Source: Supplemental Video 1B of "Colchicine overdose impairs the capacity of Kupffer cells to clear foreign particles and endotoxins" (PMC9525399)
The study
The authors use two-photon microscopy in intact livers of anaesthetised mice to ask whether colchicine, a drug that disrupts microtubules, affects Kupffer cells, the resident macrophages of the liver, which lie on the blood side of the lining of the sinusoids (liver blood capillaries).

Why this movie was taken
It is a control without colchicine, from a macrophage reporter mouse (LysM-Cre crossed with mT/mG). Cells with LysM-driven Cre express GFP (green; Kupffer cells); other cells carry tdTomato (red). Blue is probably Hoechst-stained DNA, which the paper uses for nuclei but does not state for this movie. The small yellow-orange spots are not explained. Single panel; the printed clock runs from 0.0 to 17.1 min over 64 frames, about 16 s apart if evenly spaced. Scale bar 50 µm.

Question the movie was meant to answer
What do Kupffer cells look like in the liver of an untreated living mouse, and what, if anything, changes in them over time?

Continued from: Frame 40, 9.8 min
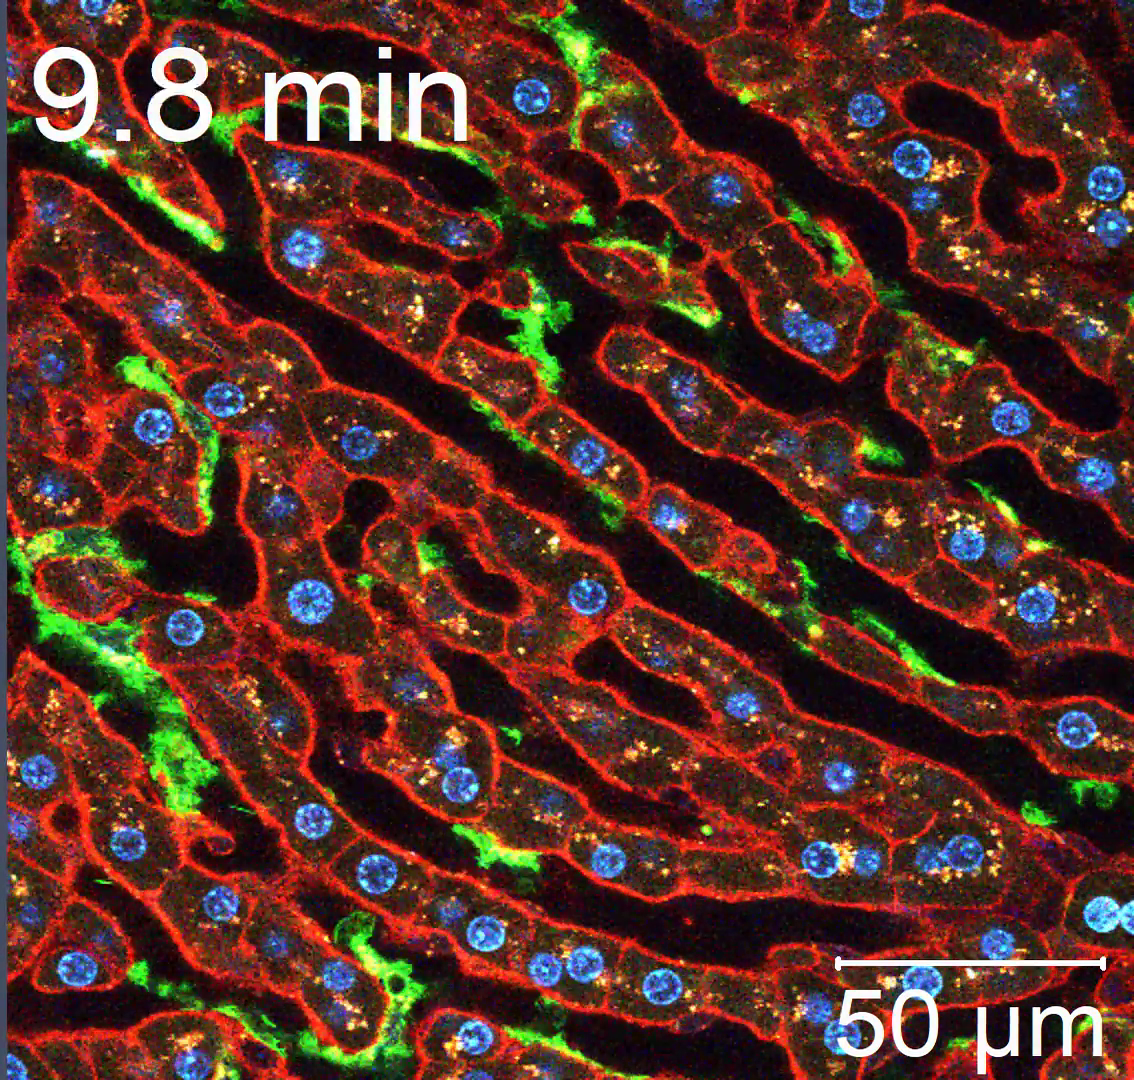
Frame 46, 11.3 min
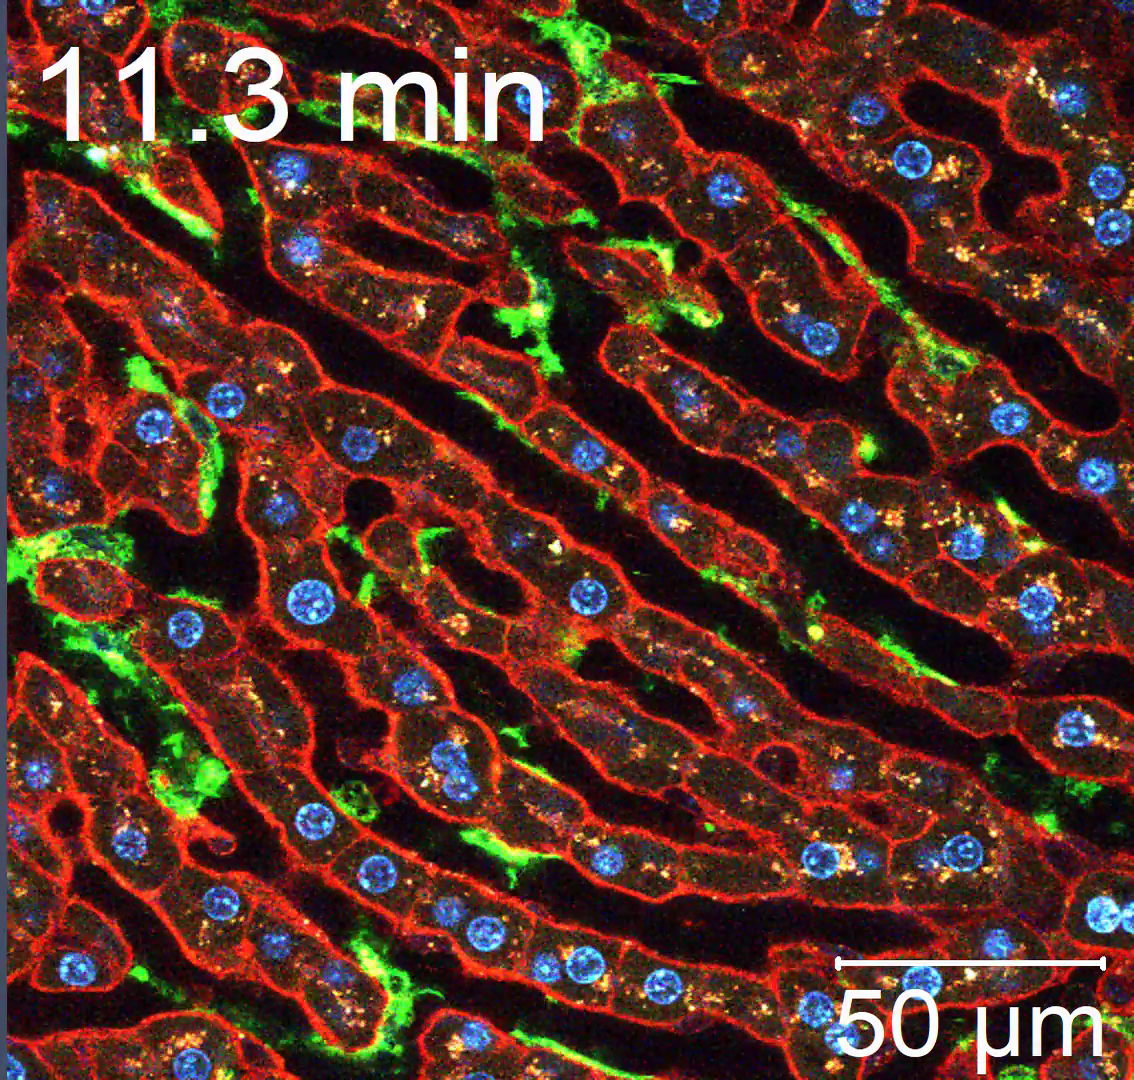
Blood-borne and resident cells now share one sinusoid. A rounded GFP-outlined cell about 6–8 µm across lies against the wall there by 10.8 min, with GFP-lined dark compartments inside. It creeps about 4–5 µm along the wall by 11.3 min, changing from upright to flattened, so it is probably a neutrophil or monocyte crawling, though its identity is unproven. A dimmer round body outlined by tdTomato stays beside it through these frames. That is probably a blood cell without LysM-Cre activity, such as a lymphocyte, travelling or lodged with it. A smooth lobe beside a Kupffer cell farther along fills much of the lumen at 10.5 min and is gone by the next frame, so it is more likely a passing leukocyte than a ruffle.

The large GFP-positive Kupffer expanse again redistributes its membrane: its band thins from 10.5 min while the lower end forms a dense block, which opens into a dark-centred, looped profile by 11.3 min. Thin processes also appear progressively in the small sinusoids nearby from about 10.5 min, and strands along an upper sinusoid join two GFP patches. These fit wall-probing protrusions, although some hepatocyte nuclei change, so slight refocusing may reveal part of them.

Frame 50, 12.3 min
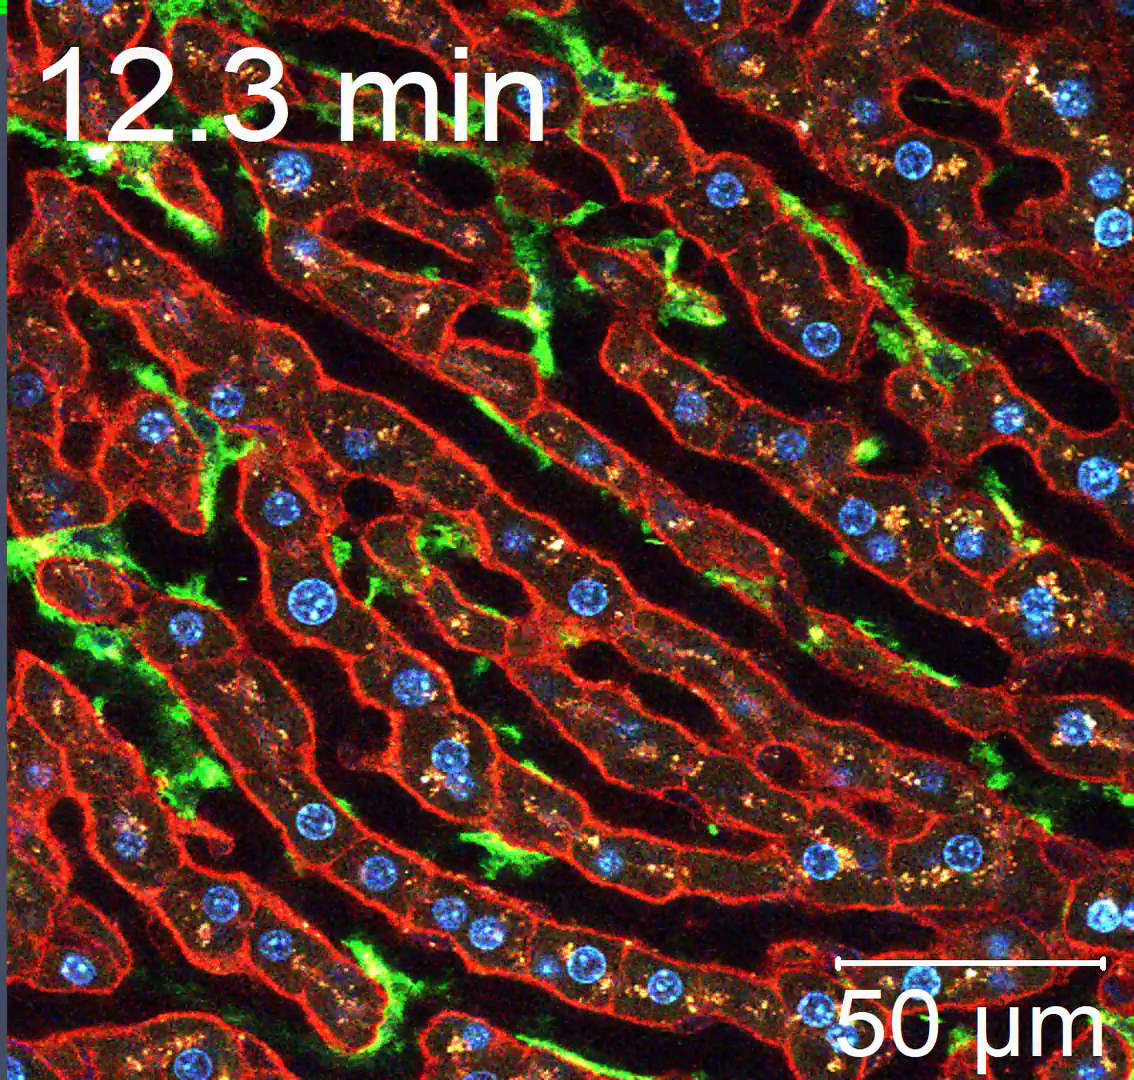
The optical section now cuts a different level of the Kupffer cells, so new branches cannot simply be read as growth. A cell stretched along one sinusoid wall comes to show a broad body with a dark, probably nuclear, centre. GFP membrane appears beside it on the opposite wall at 11.5 min, is linked by a thin strand at 12.0 min and forms a thicker arm by 12.3 min. Hepatocyte outlines and nuclei shift over the same interval, so the arm may already have bridged the lumen above or below the earlier section. Either way, such a bridge puts Kupffer membrane across the path of blood.

Change that refocusing explains less well is seen in the large expanse, where several curled loops lie in the lumen at 11.8 min and only a compact patch remains at 12.0 min, while the hepatocyte outlines barely differ. Its lower end looks looser by 12.3 min. Cells in the small sinusoids nearby also form rings and hooks that become denser patches, consistent with ruffles folding back, though no uptake is visible.

The rounded GFP-outlined cell has left its sinusoid by 11.5 min, supporting a brief leukocyte pause.

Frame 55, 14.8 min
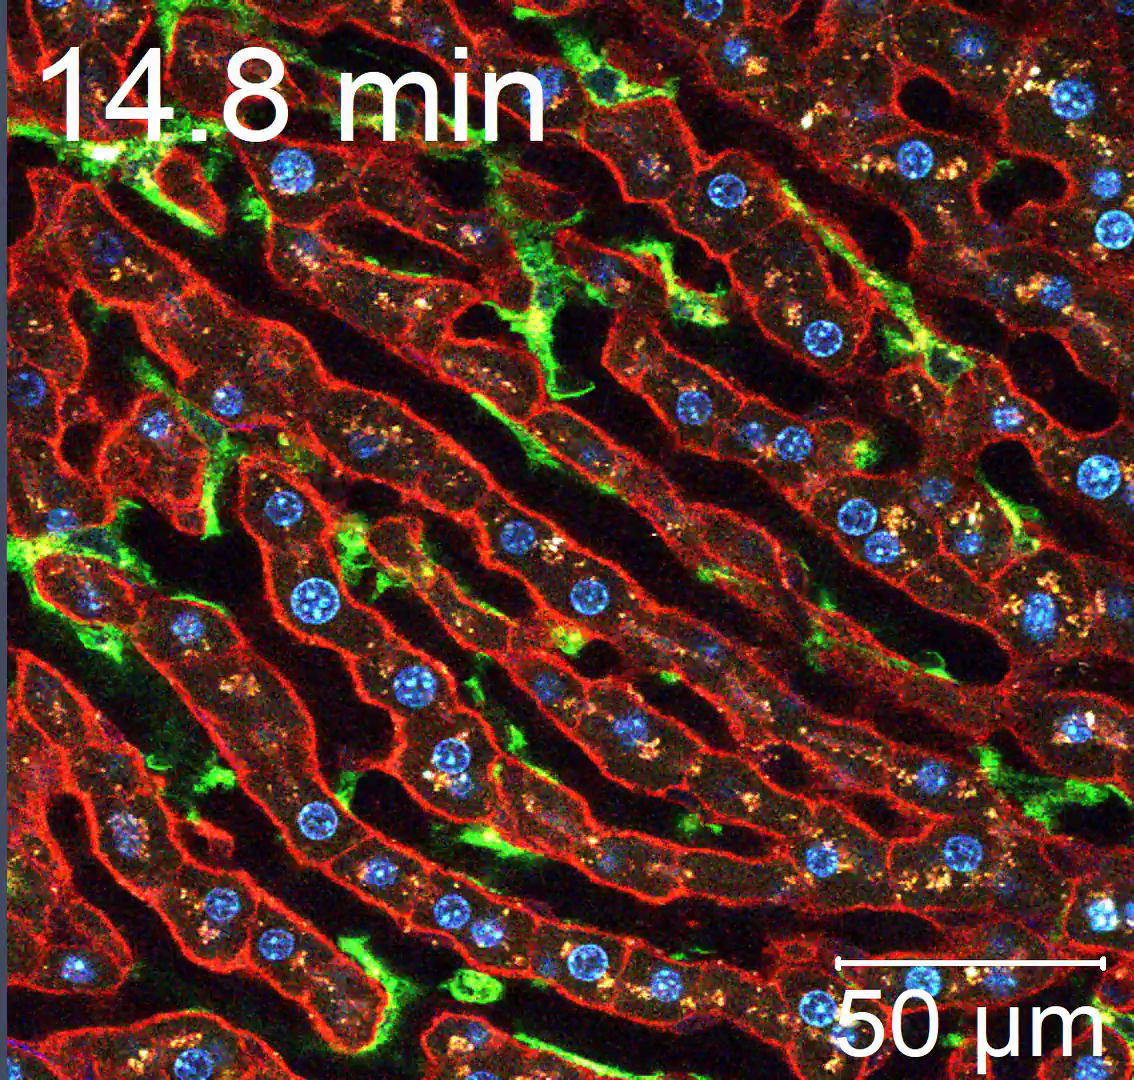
LysM-lineage leukocytes now seem to crawl through the sinusoids as well as pause in them. An elongated GFP cell with dark compartments inside lies near the lower-edge Kupffer cell at 14.1 min and moves about 8–9 µm toward it by 14.6 min, rounding up on the way. That is roughly 15 µm per minute, consistent with a neutrophil or monocyte crawling on the wall. By 14.8 min it has slipped back slightly.

A rounded GFP body reaches a narrow central sinusoid at 14.3 min, after a similar body lay nearly 20 µm away at 14.1 min, though the two are not linked by a continuous path. It lies beside a dimmer ring, then moves several micrometres into the narrow neck by 14.8 min. There its outline merges with looped membrane of a Kupffer cell process, so the cells cannot be separated. Striped streaks at 14.3 min show others passing much faster. Hepatocyte outlines are stable from 14.1 to 14.8 min, so these movements are real.

The Kupffer cells hold their posts. The upper central junction cell's tip hook is present at 14.1 min, absent soon after, and curls out again by 14.8 min. The clock skips from 12.3 to 14.1 min and hepatocyte outlines differ across the gap, so the sparse look of the large expanse mainly reflects a new focal plane.

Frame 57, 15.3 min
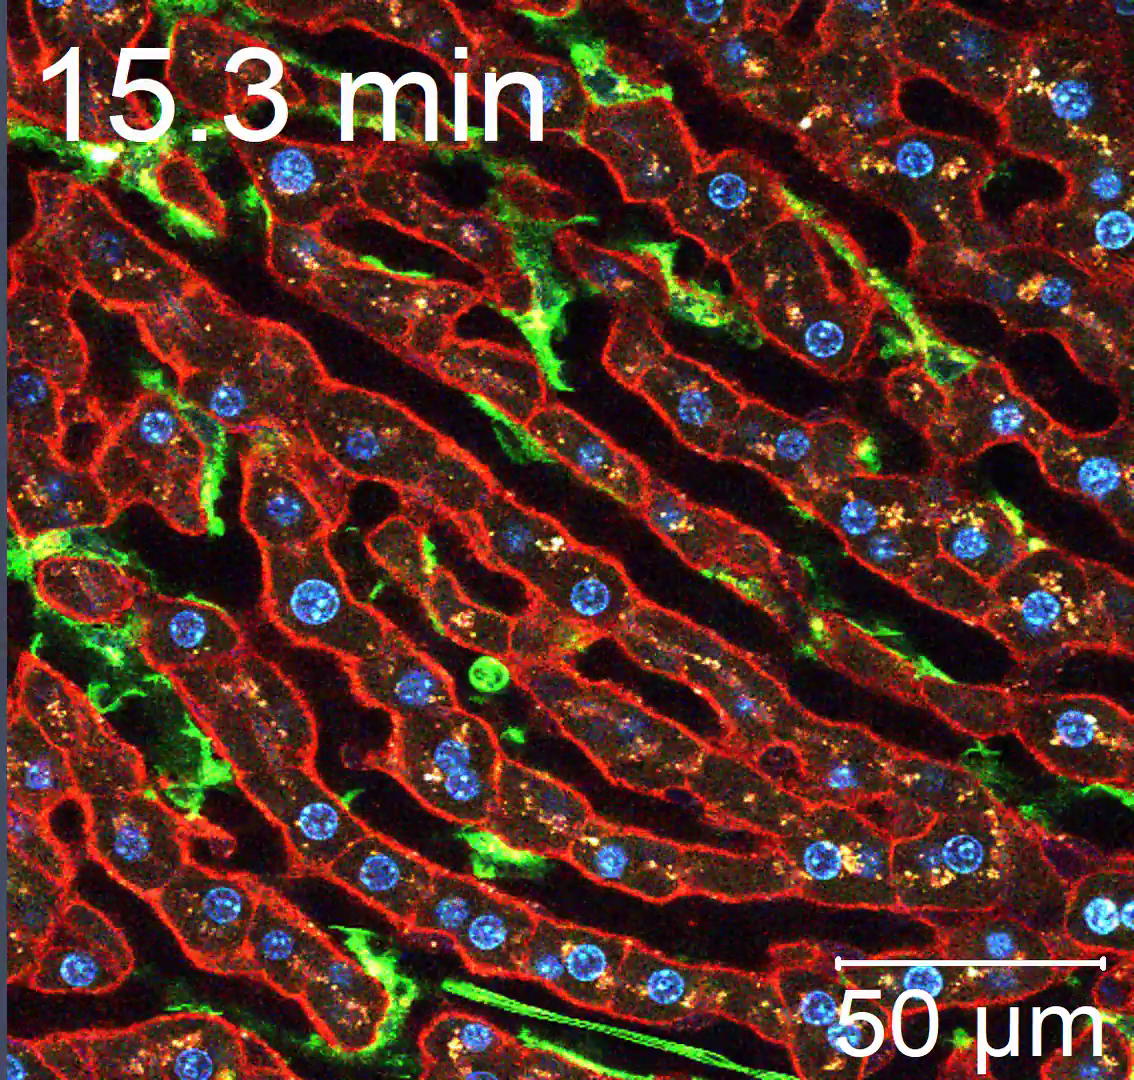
LysM-lineage leukocytes occupy several sites along one sinusoid while the Kupffer cells remain. At 15.1 min a compact GFP ball sits in the narrow neck, and a second round cell about 8 µm across, with dark internal compartments, appears farther along the same sinusoid. By 15.3 min neither is at its place, and a similar round cell lies between them, about 35 µm from each. Either could have moved there at more than 2 µm/s, too fast for crawling, or a third cell could have come into view. Hepatocyte nuclei and outlines change sharply in the same frame, so the focal plane moved and no journey can be assigned. The cell that crawled near the lower-edge Kupffer cell has left by 15.1 min, before that shift. Long striped streaks there at 15.3 min mark much faster transit.

The large Kupffer expanse shows a new strand along one wall at 15.1 min, while the plane is still steady. The fuller, fringed patches on both walls and the loss of the junction cell's tip hook come only at 15.3 min, so refocusing may explain much of both.

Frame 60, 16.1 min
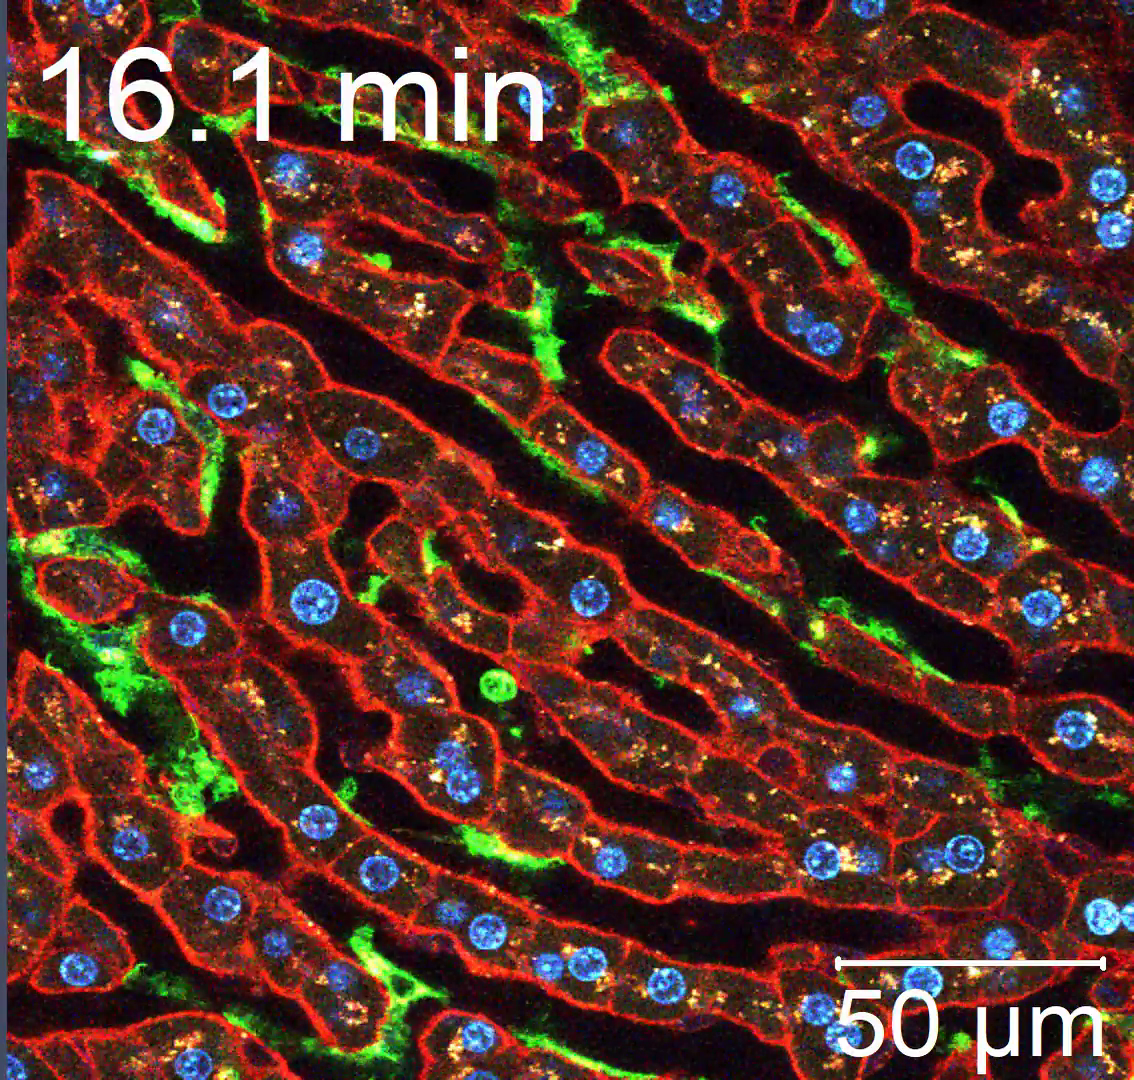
One rounded GFP-outlined leukocyte, about 7–8 µm across, is now held in the narrow sinusoid. It shifts only about 3 µm in roughly 45 s, while nearby hepatocyte nuclei hardly move sideways. That suits slow crawling or loose adhesion to the wall, and it stays in view through a further change of focus. The fast-transit streaks are gone by 15.6 min.

Kupffer cells flatten in some places and bunch up in others. In the long central sinusoid, a wedge reaching into the lumen becomes a thin wall-hugging strip. In a small sinusoid above, a flat strip shortens by 15.6 min and is a compact knob by 15.8 min. The large expanse gathers loops into a ruffled clump by 15.8 min, and the lower-edge cell changes from a looped to a branched tip with a side arm by 16.1 min. All probably reflect local actin assembly and retraction.

At 16.1 min several hepatocyte nuclei appear or fade as the focal plane moves again. The fuller look of the expanse and the slimmer central junction cell in that frame are therefore at least partly refocusing.

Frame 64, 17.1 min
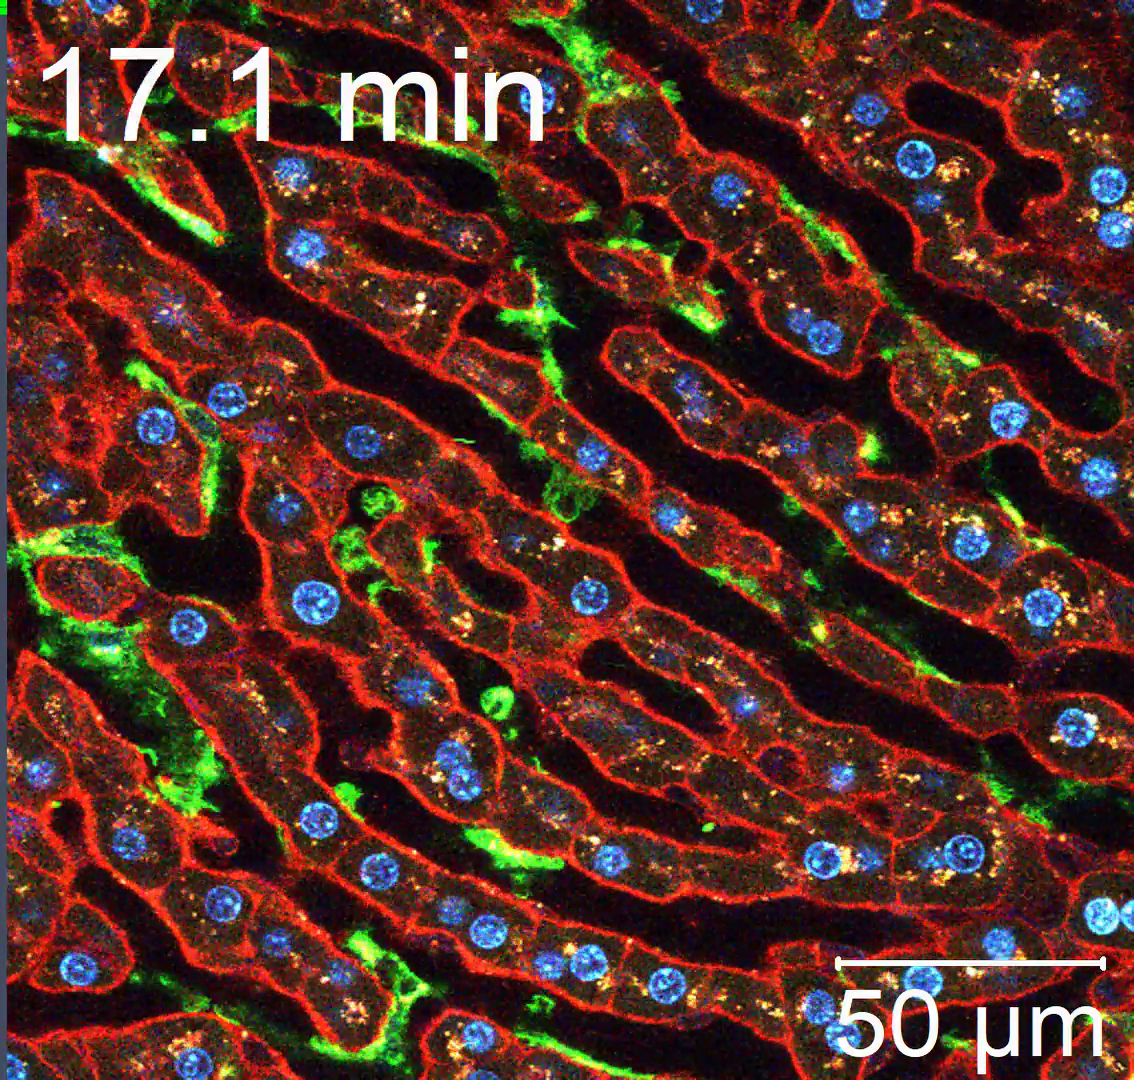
LysM-lineage leukocytes keep gathering in the narrow sinusoids while the Kupffer cells go on remodelling in place. A rounded GFP-outlined body with dark compartments settles in a small sinusoid beside a Kupffer cell process by 16.8 min, and a second, about 7–8 µm across, lies just behind it by 17.1 min. Nearby hepatocyte nuclei look much the same, so arriving leukocytes, perhaps slowed by the narrow passage, are likelier than refocusing. The cell held farther along creeps only about 3 µm and becomes less round, which fits adhesion. Streaks at 16.6 min show others still passing quickly.

In the long central sinusoid, looped GFP membrane appears beside a wall-hugging Kupffer strip at 16.3 min and persists; it could be a ruffle or another adherent leukocyte. The central junction cell grows side arms, and a small wall-bound ring compacts into a knob.

Over 17 minutes without colchicine, Kupffer cells thus hold their positions, stay spread and irregular, and continually reshape their membrane.

